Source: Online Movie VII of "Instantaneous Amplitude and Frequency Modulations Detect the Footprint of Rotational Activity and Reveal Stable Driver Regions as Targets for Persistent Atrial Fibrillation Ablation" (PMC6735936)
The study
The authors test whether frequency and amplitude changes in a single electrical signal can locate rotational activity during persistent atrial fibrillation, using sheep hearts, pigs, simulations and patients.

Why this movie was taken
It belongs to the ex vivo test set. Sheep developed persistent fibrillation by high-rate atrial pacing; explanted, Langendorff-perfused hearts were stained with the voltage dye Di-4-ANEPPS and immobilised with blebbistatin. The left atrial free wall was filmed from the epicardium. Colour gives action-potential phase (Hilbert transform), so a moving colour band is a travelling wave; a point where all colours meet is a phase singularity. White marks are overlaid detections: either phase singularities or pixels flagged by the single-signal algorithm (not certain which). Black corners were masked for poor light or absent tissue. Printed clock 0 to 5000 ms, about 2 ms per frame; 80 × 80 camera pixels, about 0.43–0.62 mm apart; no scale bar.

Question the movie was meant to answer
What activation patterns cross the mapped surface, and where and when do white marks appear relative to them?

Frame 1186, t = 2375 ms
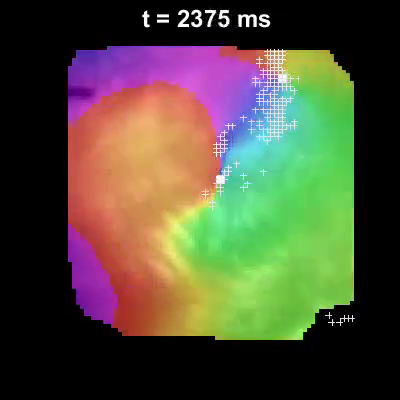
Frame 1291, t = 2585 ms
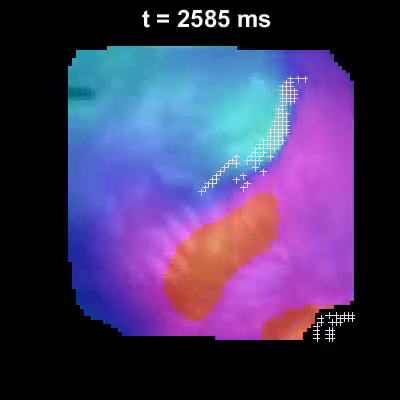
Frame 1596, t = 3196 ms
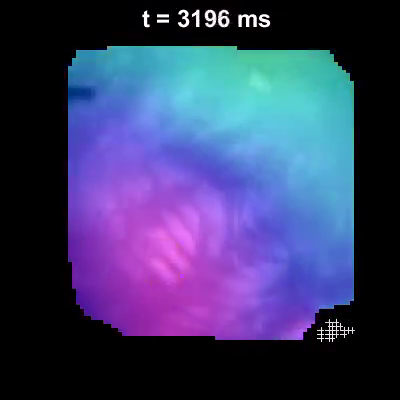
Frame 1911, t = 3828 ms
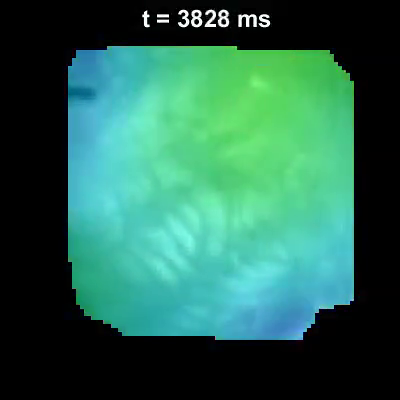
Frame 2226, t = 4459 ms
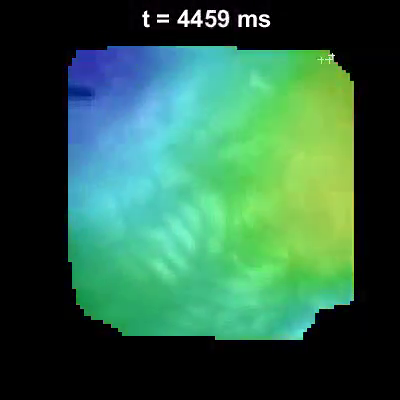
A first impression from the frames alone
Repeatedly early tissue coincides with a fixed striped structure. Seen: the fixed surface image has parallel oblique stripes in the lower-central wall. Tissue on or beside them leads at 2445 and 2585 ms and becomes the centre of ring-like early activation around 2996 and 3146-3196 ms. At 4138 ms an early tongue from the left edge reaches the same tissue. The slow central strip at 1743 ms also borders it. Inference: the stripes might be muscle bundles or another wall structure that favours transmural breakthrough and also forms a zone of abrupt conduction change. They could be only vessels, fat or surface glare, and the leading site shifts several millimetres.

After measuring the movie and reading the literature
Early wave sites near stripes, briefly only
In one fibrillating sheep left atrium, a few waves surfaced over or beside a striped patch of wall, as the paper itself draws, but a clear closed centre was seen there in only about 2 of 20 late beats and a special role for the stripes is not shown.

The question was whether a striped patch in the lower-central wall of a fibrillating sheep left atrium is a preferred place for activation to start. The decisive tests, endocardial mapping, histology and the same heart's other movies, cannot be run here. The stripes are fixed in the image, but whether they are muscle, vessel, fat or glare is unknown.

I rebuilt activation times from the colour phase. After 2400 ms, 4 of 4 new islands away from the field edge begin on the textured mask, at 2445, 2585, 2966 and, weakly, 3888 ms. So the reader saw something. But a local early pit of 6 ms or more lies inside the patch in only 2 of 20 late beats, and only the 2961 ms beat is also the earliest place in the field (10 ms deep). At 2449 and 2583 ms the re-entry channel in the upper right leads by some 40 ms. The centre claimed at 3146-3196 ms is not closed; the 3201 ms beat is earliest at the bottom edge. The tongue at 4138 ms is a wave arriving from the left.

The site moves about 11 mm between 2585 and 2961 ms. Moving the four islands together at random gives p of 0.04-0.06, on a window picked because it looked striking. Three measurements lean the reader's way: those borderline p values; 8 of 25 pits inside the patch against 2.8 expected by area, though not independent; and a patch on the early side for 16 successive beats, 2449-4394 ms. The last partly reflects waves entering from nearby edges. Before 2400 ms the patch is average, and in the last four beats it is late. Brightness does not imprint on timing.

None of four other movies shows an excess, including 1 of 2 islands in sheep 1, whose stripes are clearest. That test is weak and concerns other hearts.

The movie is Online Movie VIII, sheep 4. Online Figure XVII A already draws these early islands over the stripes and names figure-of-eight re-entry, breakthroughs and planar waves. No passage found mentions stripes or bundles. The nearest opened study quantified repeated new-wave sites in dog atria (PMC6251188); bundle and fibrosis models exist (PMC7047215). Only the match to a visible stripe patch would be new, and it is not established.

My reading: a brief, shifting breakthrough or re-entry exit passing over a conspicuous patch (about 72%). A bundle-guided exit remains possible (about 15-18%).

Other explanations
1. Stripes mark pectinate or other muscle bundles that favour transmural breakthrough: about 18%. For: the supplement says the left atrial appendage surface was filmed, where pectinate muscles are expected (established knowledge); all the 'against' items listed under the best explanation. Against: the site moves by about 11 mm; the patch is average before 2400 ms and late in the last beats; no excess in 4 other movies; stripe identity unknown.

2. Independent focal firing at the patch: about 5%. For: closed ring at 2961 ms. Against: only one strong ring, site not stable.

3. Optical artefact, stripe brightness or glare biasing the phase: about 3%. For: brightness is blended into the colours. Against: no fine-scale correlation (mean r 0.05), and timing patterns change between beats while the stripes do not.

4. Other: about 2%. Intramural scroll-wave filament exits, which the authors propose for sheep 3, are counted inside the best explanation because they cannot be separated here.

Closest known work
Nearest opened: PMC6251188 (passages): canine cholinergic AF, optically mapped; three of four preparations had stable preferential sites of new wavefronts; simulations tied them to few interlayer connections, fibrosis and repolarisation differences. Same: repeated new waves at preferred sites. Differs: species and model, repeated sites quantified, no visible surface stripes. Left as new: only the match to a visible striped patch, which is not established here.

PMC6735936 (source, passages plus supplement): same movie, same beats shown as breakthroughs; no stripe association.

PMC7047215 (passages): model with endocardial bundles plus human mapping; epicardial fibrosis and layer dissociation tested as causes of breakthroughs. Candidate mechanism only.

PMC11584087 (abstract opening only): bilayer model of breakthroughs under heterogeneous layer connection.

PMC4637448 (abstract opening only): wall-thickness structures and spiral-wave drift in simulation.

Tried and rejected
Hue-brightness crosstalk as the cause: rejected, mean r 0.05. Persistent earliness of the patch over the whole movie: rejected, rank 52.9 before 2400 ms, and 60-84 in the last five beats bar none, 4535-4923 ms (only four beats). Generalising to other textured fields: no excess in four movies, with a crude mask. Pits before 2400 ms are reported but not relied on, because phase singularities make nearest-beat timing ambiguous. A simple area test on the 25 pits was not used, since they are not independent. A first run of the event code gave no output and was rewritten.

